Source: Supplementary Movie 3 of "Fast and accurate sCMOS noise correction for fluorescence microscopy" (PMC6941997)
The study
The authors present ACsN, an algorithm that combines camera calibration, noise estimation and sparse filtering to correct noise from sCMOS cameras, and test it on many kinds of fluorescence microscopy.

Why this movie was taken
It is the single-particle tracking test. There are no cells: a 1-µm fluorescent bead diffuses in deionized water between slide and coverslip, filmed with a 60× water immersion objective (NA 1.2) and an sCMOS camera. Left panel: the recording before ACsN. Right panel: the same recording after ACsN. Grey level is bead fluorescence plus background. Purple circles mark the positions of localized particles; coloured lines are estimated trajectories laid over the video, each colour a different trajectory. Circles and lines are added by software. The dark vertical line inside each panel is not explained in the caption. Exposure 1 ms, frame rate 1 kHz; no clock is printed. Scale bar 3 µm.

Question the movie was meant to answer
How do the localization and the estimated trajectory of a moving bead compare between the recording before and after noise correction?

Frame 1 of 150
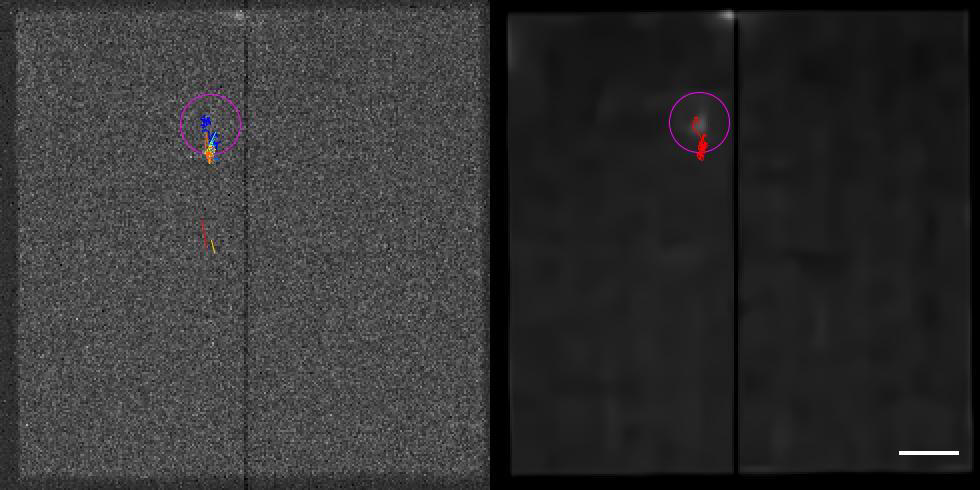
The system is a single 1-µm fluorescent bead suspended in water, with no cells. Water molecules strike it from all sides, and the momentary imbalance pushes it in random steps while viscous drag erases its momentum almost at once. From the Stokes–Einstein relation, a free bead this size at room temperature should diffuse at about 0.4–0.5 µm²/s, or roughly 30 nm per axis in each 1-ms frame; a nearby glass surface would slow it. With so few photons per exposure, camera noise can blur or fake steps that small, so the experiment asks whether removing noise recovers the bead's true path.

At this moment the bead is barely distinguishable before correction and is a faint, diffuse spot after it, yet both recordings place it almost identically. The paths are already drawn, so they include positions from other frames, not the bead's past. Before correction, the path is broken into several tracks, with two isolated segments about 5 µm away, probably noise mistaken for the bead. After correction, one continuous track remains. It spans about 2 µm parallel to the dark line but only about 0.75 µm across it. That is longer than free diffusion would typically give in 150 ms, so drift, flow or a longer frame interval is possible. Its narrowness may not be the bead's own: the line lies within about 2 µm and could bias where the software finds a blob.

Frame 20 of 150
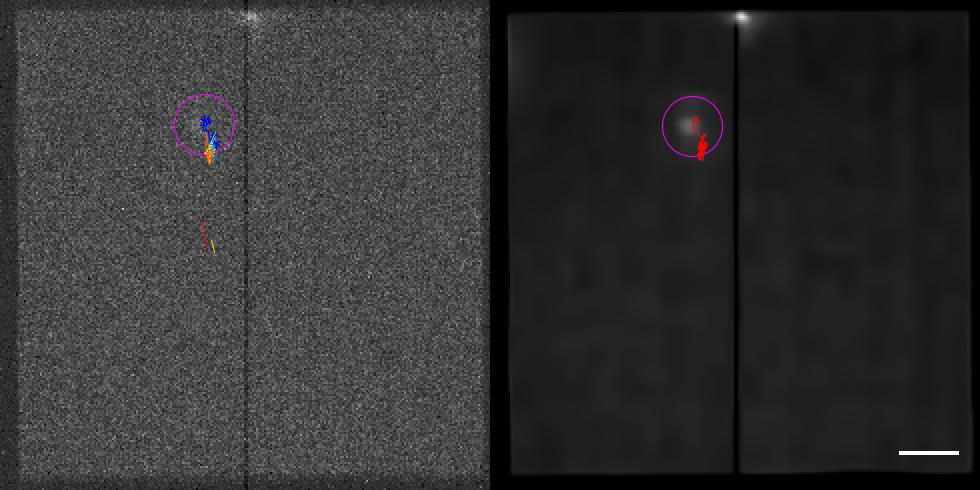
The bead keeps stepping randomly as water molecules buffet it, ending about 0.35–0.4 µm from where it began and farther from the dark line. Free diffusion predicts a typical displacement nearer 0.2 µm over 19 ms, so this is a large but possible excursion. Both recordings place the bead within about 0.15 µm of each other, so its faint signal still suffices for detection before correction. Correction makes the spot easier to see, but it stays broad, probably because the bead is out of focus. Its glow ends slightly farther from the line than its mark, so the marks may understate the sideways move.

Before correction, the software also marks two spots without a particle, at frames 10 and 15, across the dark line and more than 5 µm from the bead. They last one frame each and have no corrected counterpart, as expected for noise.

A second source at the edge of the field, probably another bead, brightens and shifts roughly 0.6–0.8 µm the opposite way, mostly in the second half of the interval. These opposing motions weaken my earlier suggestion of shared drift or flow, at least along this axis. The source crosses the dark line and is cut by the field edge, so its apparent speed, too fast for a free 1-µm bead at 1 ms per frame, is uncertain.

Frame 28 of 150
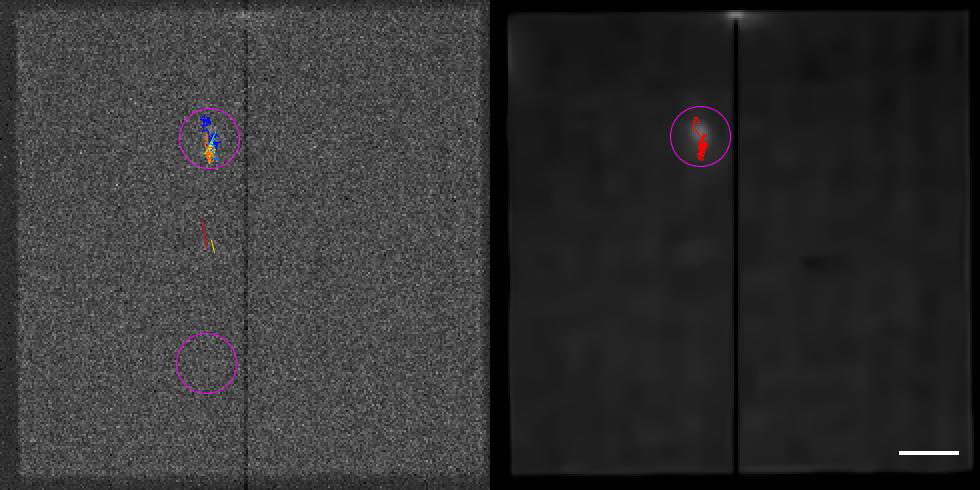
The bead turns back toward the dark line and down along the long axis of its drawn track. It changes little at first, then covers most of a roughly 0.65 µm displacement in the last few frames. Free diffusion predicts only about 0.12 µm in 8 ms, so chance alone is an unlikely explanation. Displayed frames may be more than 1 ms apart, or photon noise may shift the localizations. Both recordings agree within about 0.1 µm, but they share the same photons, so this does not exclude that error.

Before correction, the software also marks three spots where no particle is evident, one about 11 µm from the bead. Two of these, in successive frames, lie 3.4 µm apart, far beyond a diffusive step, and none appears after correction, so they are not the bead. Nor are they scattered at random: with the two earlier ones, all five fall in two narrow columns, roughly 2 µm to either side of the dark line. A blob-finding filter this broad probably reads the background flanking a dark line as slightly bright, so noise there passes its threshold first. The bead sits in one of these columns, so its sideways position may be pulled toward the column too.

The edge source dims and spreads, perhaps as another bead leaves the field or focus.

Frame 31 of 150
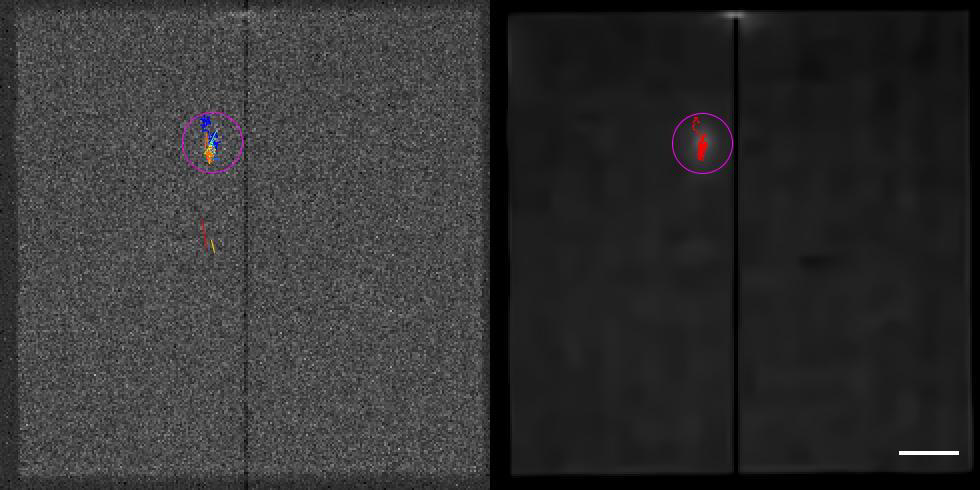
The bead keeps moving down the long axis of its track, about 0.3–0.35 µm in three frames, into the dense stretch of the corrected path where many of its positions pile up. Free diffusion predicts only about 0.07 µm in 3 ms, so the excess over theory persists. Both recordings show the motion and agree within about 0.1 µm. The largest step comes first, and none clearly reverses. The smoothness of the corrected path is weak evidence for real motion, however: residual background patterns persist over several corrected frames while the uncorrected noise is unrelated from one frame to the next, so correction appears to pool neighbouring frames, and errors would then be shared rather than bounce back. The uncorrected frames are independent, and they show the same overall descent, which is better support for a real displacement. Displayed frames more than 1 ms apart, or a local flow or pull on the bead, could then explain its size, though three steps are few.

The false detection about 11 µm away lasts a single frame and leaves no counterpart after correction. A real 1-µm bead could not diffuse out of view in a millisecond, so noise beside the dark line remains the best explanation.

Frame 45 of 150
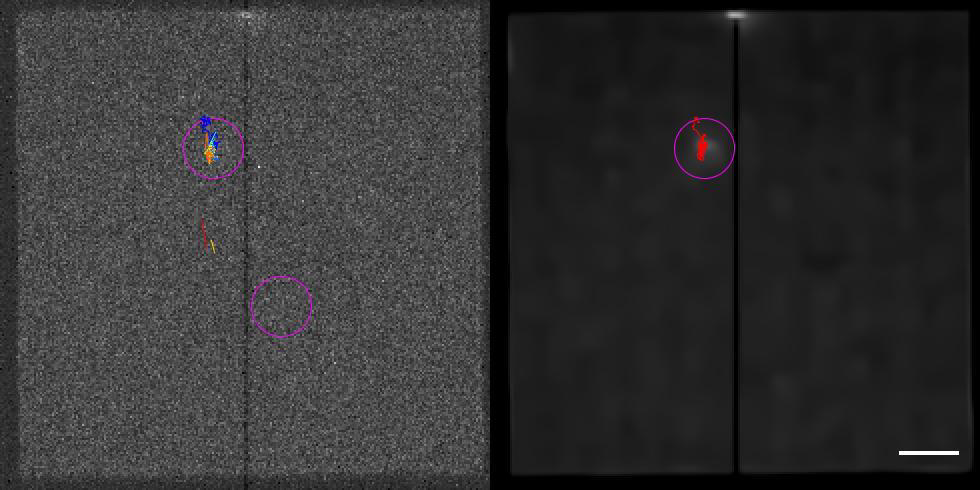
The bead keeps wandering and ends about 0.25–0.3 µm farther down its track, where free diffusion predicts about 0.15 µm in 14 ms. It did not go straight. It first drops slightly, then moves back up around frame 36, and then descends more gradually. This reversal weakens the case for a steady flow or pull; thermal motion plus localization error fits better, though a longer frame interval remains possible. The backward move looks larger before correction (about 0.45 µm over two frames) than after (about 0.2 µm), as expected if camera noise adds false displacement and correction smooths over time.

The bead also wanders toward the dark line: its glow sits on the line side of its mark, by about 0.2–0.3 µm around frame 40. That lag is what a detector pulled back toward its preferred column beside the line would produce, so the marks probably hide part of this sideways motion.

Before correction, a brief detection falls beside the isolated segments, suggesting how they arose, and another lies about 8.6 µm from the bead across the line. Neither is marked after correction, and both fall in the same two columns as the earlier ones, so noise favoured by the line is likelier than a defocused bead.

The edge source dims and then brightens again, so it did not leave; it probably moved through focus.

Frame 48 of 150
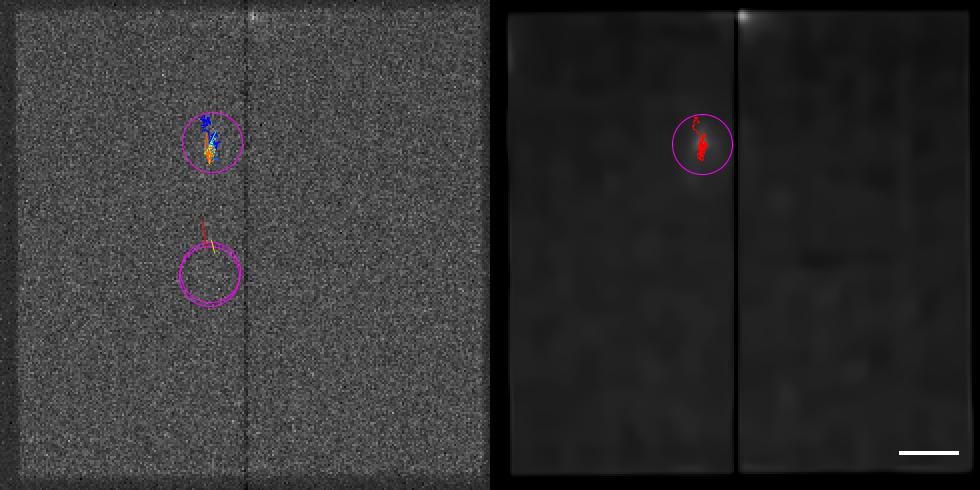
The bead reverses again, stepping about 0.2 µm back up its track after correction, where free diffusion predicts about 0.07 µm in 3 ms. After correction it barely moves until the last frame, which holds most of the displacement. Before correction it also appears to swing about 0.2 µm toward the dark line and back, with little counterpart after correction, so that detour is probably localization error from camera noise. Another reversal further weakens steady flow, but the excess step size remains unexplained.

Before correction, false detections jump about 5, 7 and then 2 µm between successive frames, impossible for a diffusing 1-µm bead. They switch from the column on the far side of the dark line to the one on the bead's side, the two places where noise is most easily taken for a blob. The last is a cluster of nearly overlapping detections, probably several maxima in one patch. None is marked after correction.

The edge source changes from a smear across the dark line to a compact spot beside it, shifting about 0.3 µm. Interference from the line or image edge makes that motion uncertain.

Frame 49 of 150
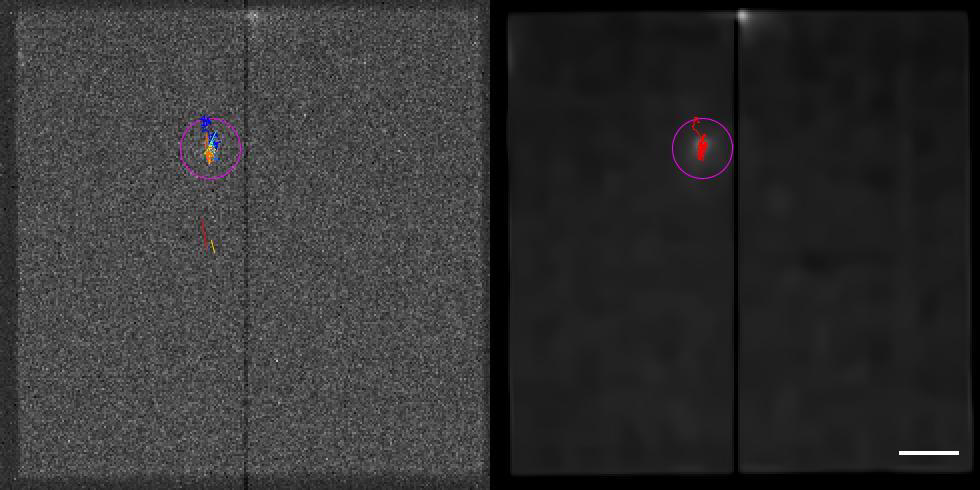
The bead's last upward step is undone: it returns about 0.2 µm down the track after correction, to roughly where it was before that step. A free 1-µm bead should move only about 30 nm per axis in 1 ms, so two opposite steps this large in succession are poor candidates for real motion. Localization error in the previous frame is likelier, so the reversal I reported there was probably largely false. It also revives photon noise as part of the excess step size, since correction cannot restore photons that never arrived. Before correction the return is larger, about 0.3–0.35 µm, consistent with added camera noise. The edge source stays nearly still, which argues against a shift of the whole sample.

The clustered false detections, about 6.5 µm from the bead, vanish within this frame and again had no marked counterpart after correction, as expected for chance noise maxima. Only the bead is now marked in both recordings, with positions agreeing within about 0.1 µm.

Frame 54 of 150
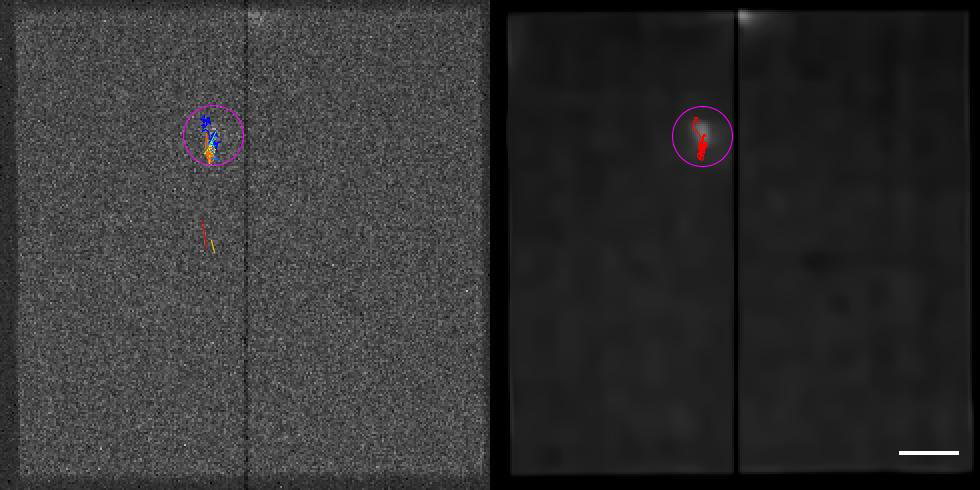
The bead makes a sustained excursion back up its track, about 0.6 µm in five frames, where free diffusion predicts only about 0.1 µm in 5 ms. After correction it hardly moves at first, then takes one large step of roughly 0.35 µm at frame 51 and keeps climbing in smaller steps. The faint glow itself now sits clear of the dense path below. Both recordings end within about 0.1 µm of each other, and the gain is not undone, so independent localization error cannot explain most of it. This swings the balance back toward real displacement, through a longer interval between displayed frames or a brief local flow or pull; the movie cannot separate these.

Before correction, the bead first appears to drop about 0.2 µm and then leap about 0.6 µm, exaggerating the same motion, as expected from added camera noise. No false detections are marked in either recording. The edge source dims and spreads, probably from defocus, without a clear matching shift.

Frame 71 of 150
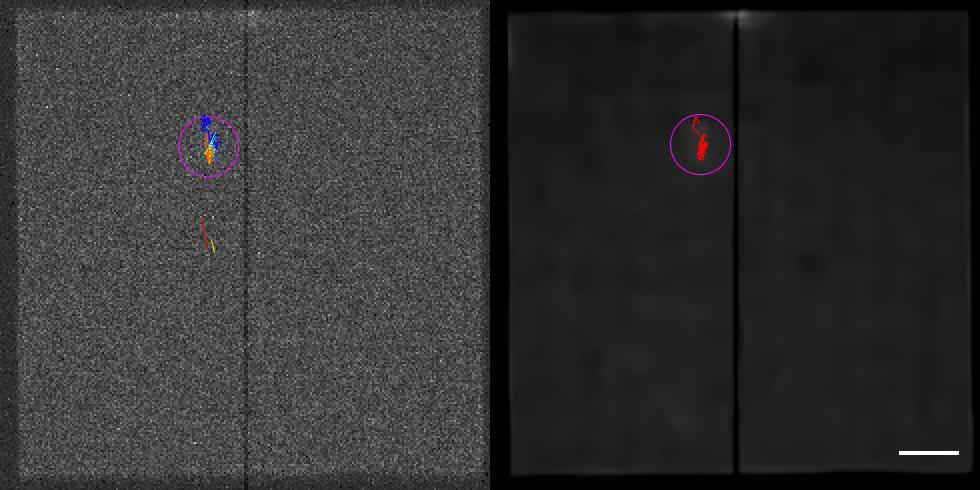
The bead holds its higher position for about ten frames, then gives back most of its recent climb. After correction, it stays within about 0.1 µm until roughly frame 65 and then drops about 0.35–0.4 µm by frame 71. Free diffusion predicts about 0.1 µm in those last 6 ms, so the excess persists. Before correction, the position jitters by 0.2–0.3 µm during the hold and the drop is larger, yet the endpoints agree within about 0.15 µm.

The bead's fluorescence is brightest around frames 57–61, then falls to about half by frame 68–71. Axial diffusion over these milliseconds would be only about 0.1 µm, too little for a simple defocus, unless displayed frames are farther apart or the bead moves faster than theory, as it does in the plane. The edge source weakens too, but the background across the field stays steady, so a shared illumination dip is not supported. Because the drop coincides with the fading, part of it may be localization error. The glow also sits up to about 0.3 µm from the marked center, toward the dark line, where the mark lags as before.

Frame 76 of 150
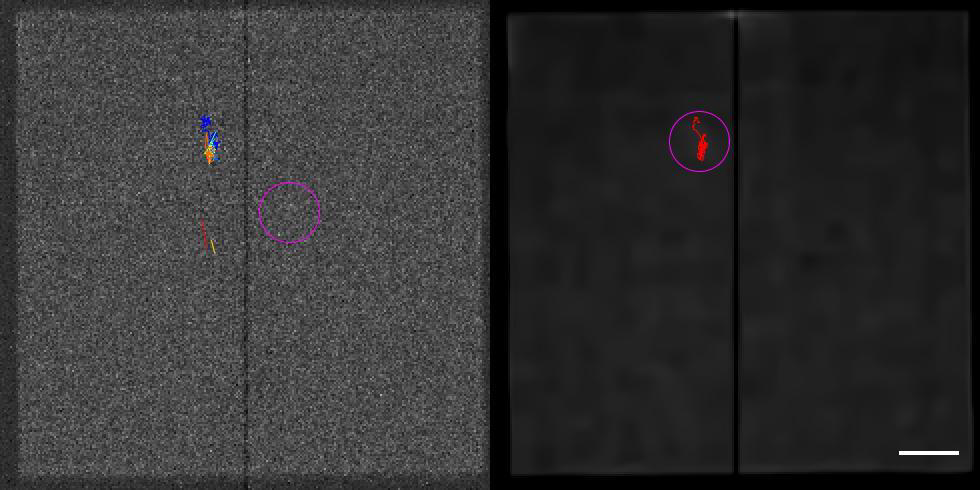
The bead is now so faint that the uncorrected recording loses it, while its random motion continues in the corrected one. Before correction, the bead is marked for two frames, missed at frame 74, marked about 1 µm higher at frame 75, and missed again at frame 76, when the only detection lies about 5 µm away across the dark line. Free diffusion predicts under 0.1 µm over that 2-ms gap, and the frame-75 mark sits about 0.6 µm from its corrected counterpart, so this jump is probably mostly localization error. Such gaps show how noise can break one bead's path into several tracks.

After correction, the bead is marked in every frame. It dips about 0.1 µm and then rises, ending roughly 0.2 µm above its starting point, closer to diffusion's expected 0.1 µm than many earlier moves. Its glow has fallen to less than a third of its recent peak, however, and correction appears to draw on neighbouring frames, so continuity does not prove accuracy. The edge source also remains weak, but the background stays steady, so the two probably lost signal separately, through focus.

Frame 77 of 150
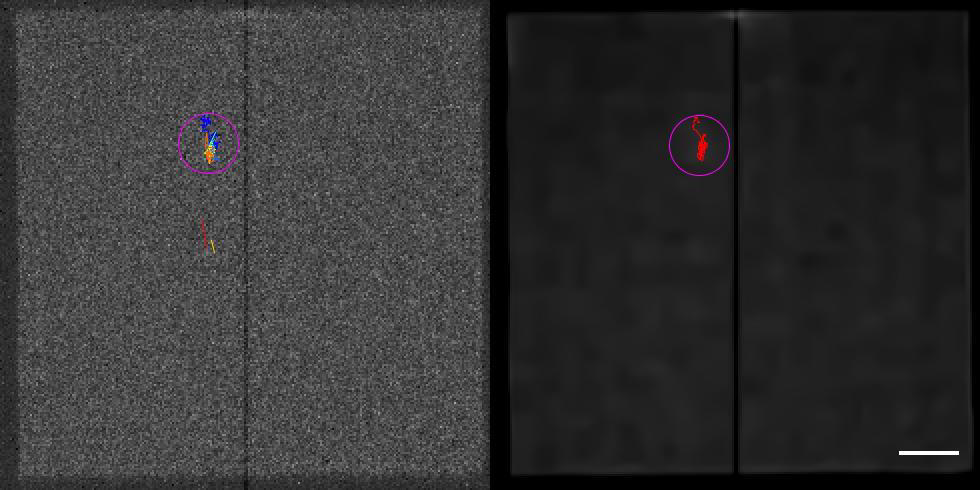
The water keeps jostling the bead, but most of the movement registered here is probably error in finding a very dim object. After correction, the bead drops about 0.2 µm in one frame, roughly undoing its recent net rise, whereas free diffusion predicts about 30 nm per axis in 1 ms. The glow is too faint to confirm either position, so the rise I called closer to diffusion may itself have been largely localization error. Displayed frames more than 1 ms apart would make a real step of this size more plausible.

Before correction, the software finds the bead again within about 0.1 µm of its corrected position, so the earlier misses were failed detections rather than the bead leaving. The mark about 5 µm away across the dark line vanishes at once and had no marked counterpart after correction, as expected for a noise peak. The edge source stays weak and nearly still, giving no sign of a whole-sample shift.

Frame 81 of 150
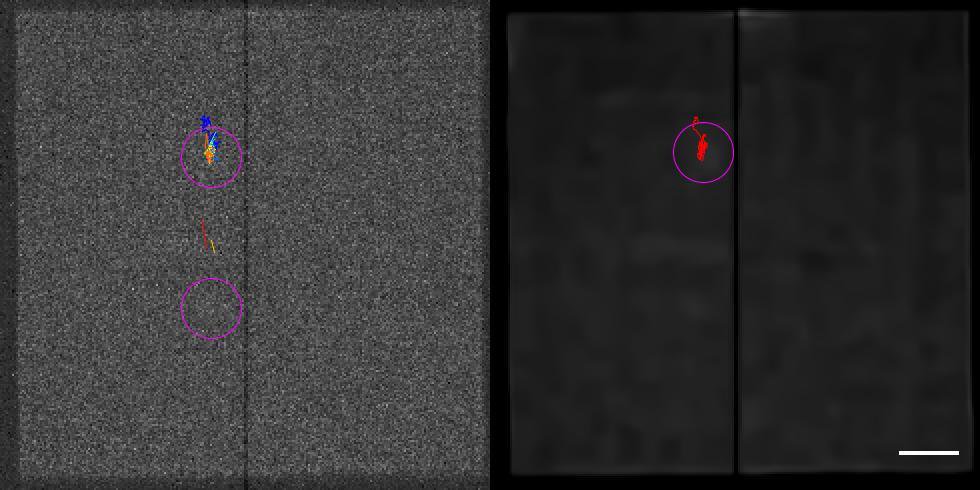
The bead drifts down its track and slightly toward the dark line, probably by random thermal steps with localization error added. After correction it covers about 0.4 µm, where free diffusion predicts just under 0.1 µm in 4 ms. The largest step comes first, about 0.2 µm, and three steps of about 0.1 µm follow, all downward. The lack of a bounce-back says little here, because correction appears to share information between neighbouring frames, which would smooth errors into a run. The same descent does appear in the independent uncorrected frames, so some real displacement is plausible, though the glow is too faint to verify each position.

Before correction, the descent is a zigzag, swinging about 0.2–0.4 µm sideways and dropping about 0.7 µm overall. Corrected positions lack these swings, so camera noise probably supplies much of them. The final positions differ by about 0.25 µm.

A new uncorrected detection about 7.5 µm below the bead has no corrected counterpart and falls in the column beside the dark line that attracts such marks. The edge source shifts slightly across the dark line and briefly brightens, but the line makes its motion uncertain.

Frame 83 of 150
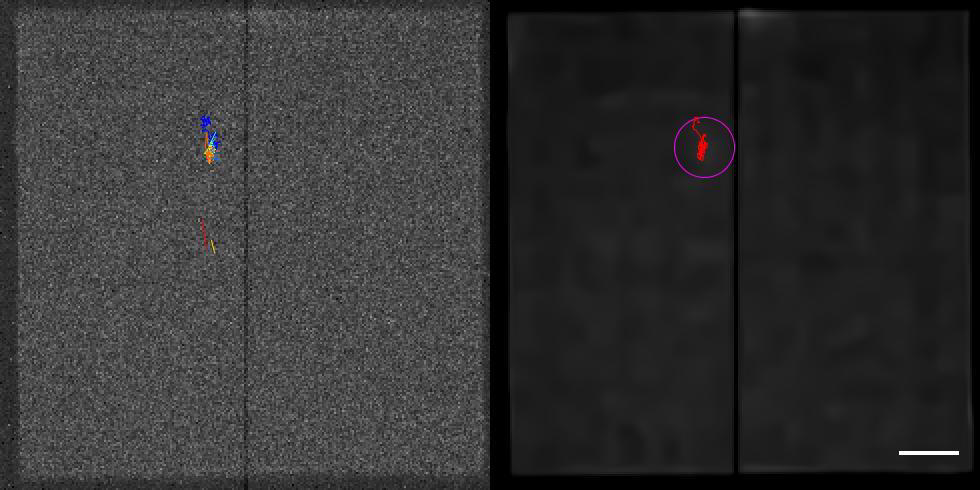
The bead is presumably still diffusing, but it is now too dim for its true steps to be separated from localization error. After correction, it barely moves in the first frame, then jumps about 0.3 µm back up its track, where a free 1-µm bead should cover only about 30 nm per axis in 1 ms. This undoes more than half of the recent descent, which weakens the case that the descent was real.

Before correction, the bead first appears to step about 0.3 µm toward the dark line, a sideways move nearly absent after correction, and is then lost altogether. The corrected recording still marks it, but its glow hardly stands out from the patchy residual background, so this shows better continuity, not proven accuracy.

The false detection about 7.5 µm below vanishes within one frame, as noise would. The background stays steady while the bead remains faint, which leaves no sign of a shared illumination dip.

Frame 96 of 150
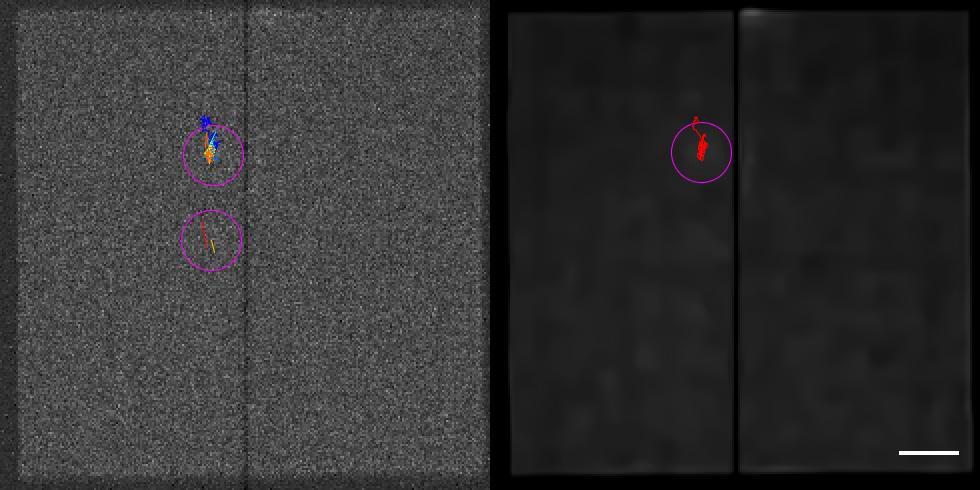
The bead mostly jiggles in place as water molecules strike it, with no sustained run. After correction it rises about 0.35 µm by frame 85, returns by frame 89, wavers by about 0.2 µm through frame 94, then drops about 0.3 µm by frame 96. It ends about 0.3 µm from its start, against the roughly 0.15 µm expected for 13 ms of diffusion. This reversal argues against steady flow. Both recordings agree within about 0.1 µm at frame 85, so camera noise alone is unlikely to have created that rise; shared photon noise or real motion could have.

This is the bead's faintest stretch. Before correction, it is repeatedly lost and found, going unmarked at frames 84, 89, 91, 94 and 95, and where it is marked it leaps by up to about 0.6 µm between frames. The corrected recording marks its barely visible glow throughout.

A detection without a corrected counterpart appears about 4 µm below the bead, on the isolated segments. An earlier one fell beside them too. Both lie in the column beside the dark line where the detector favours noise, so the repeat visit does not call for a second, defocused bead.

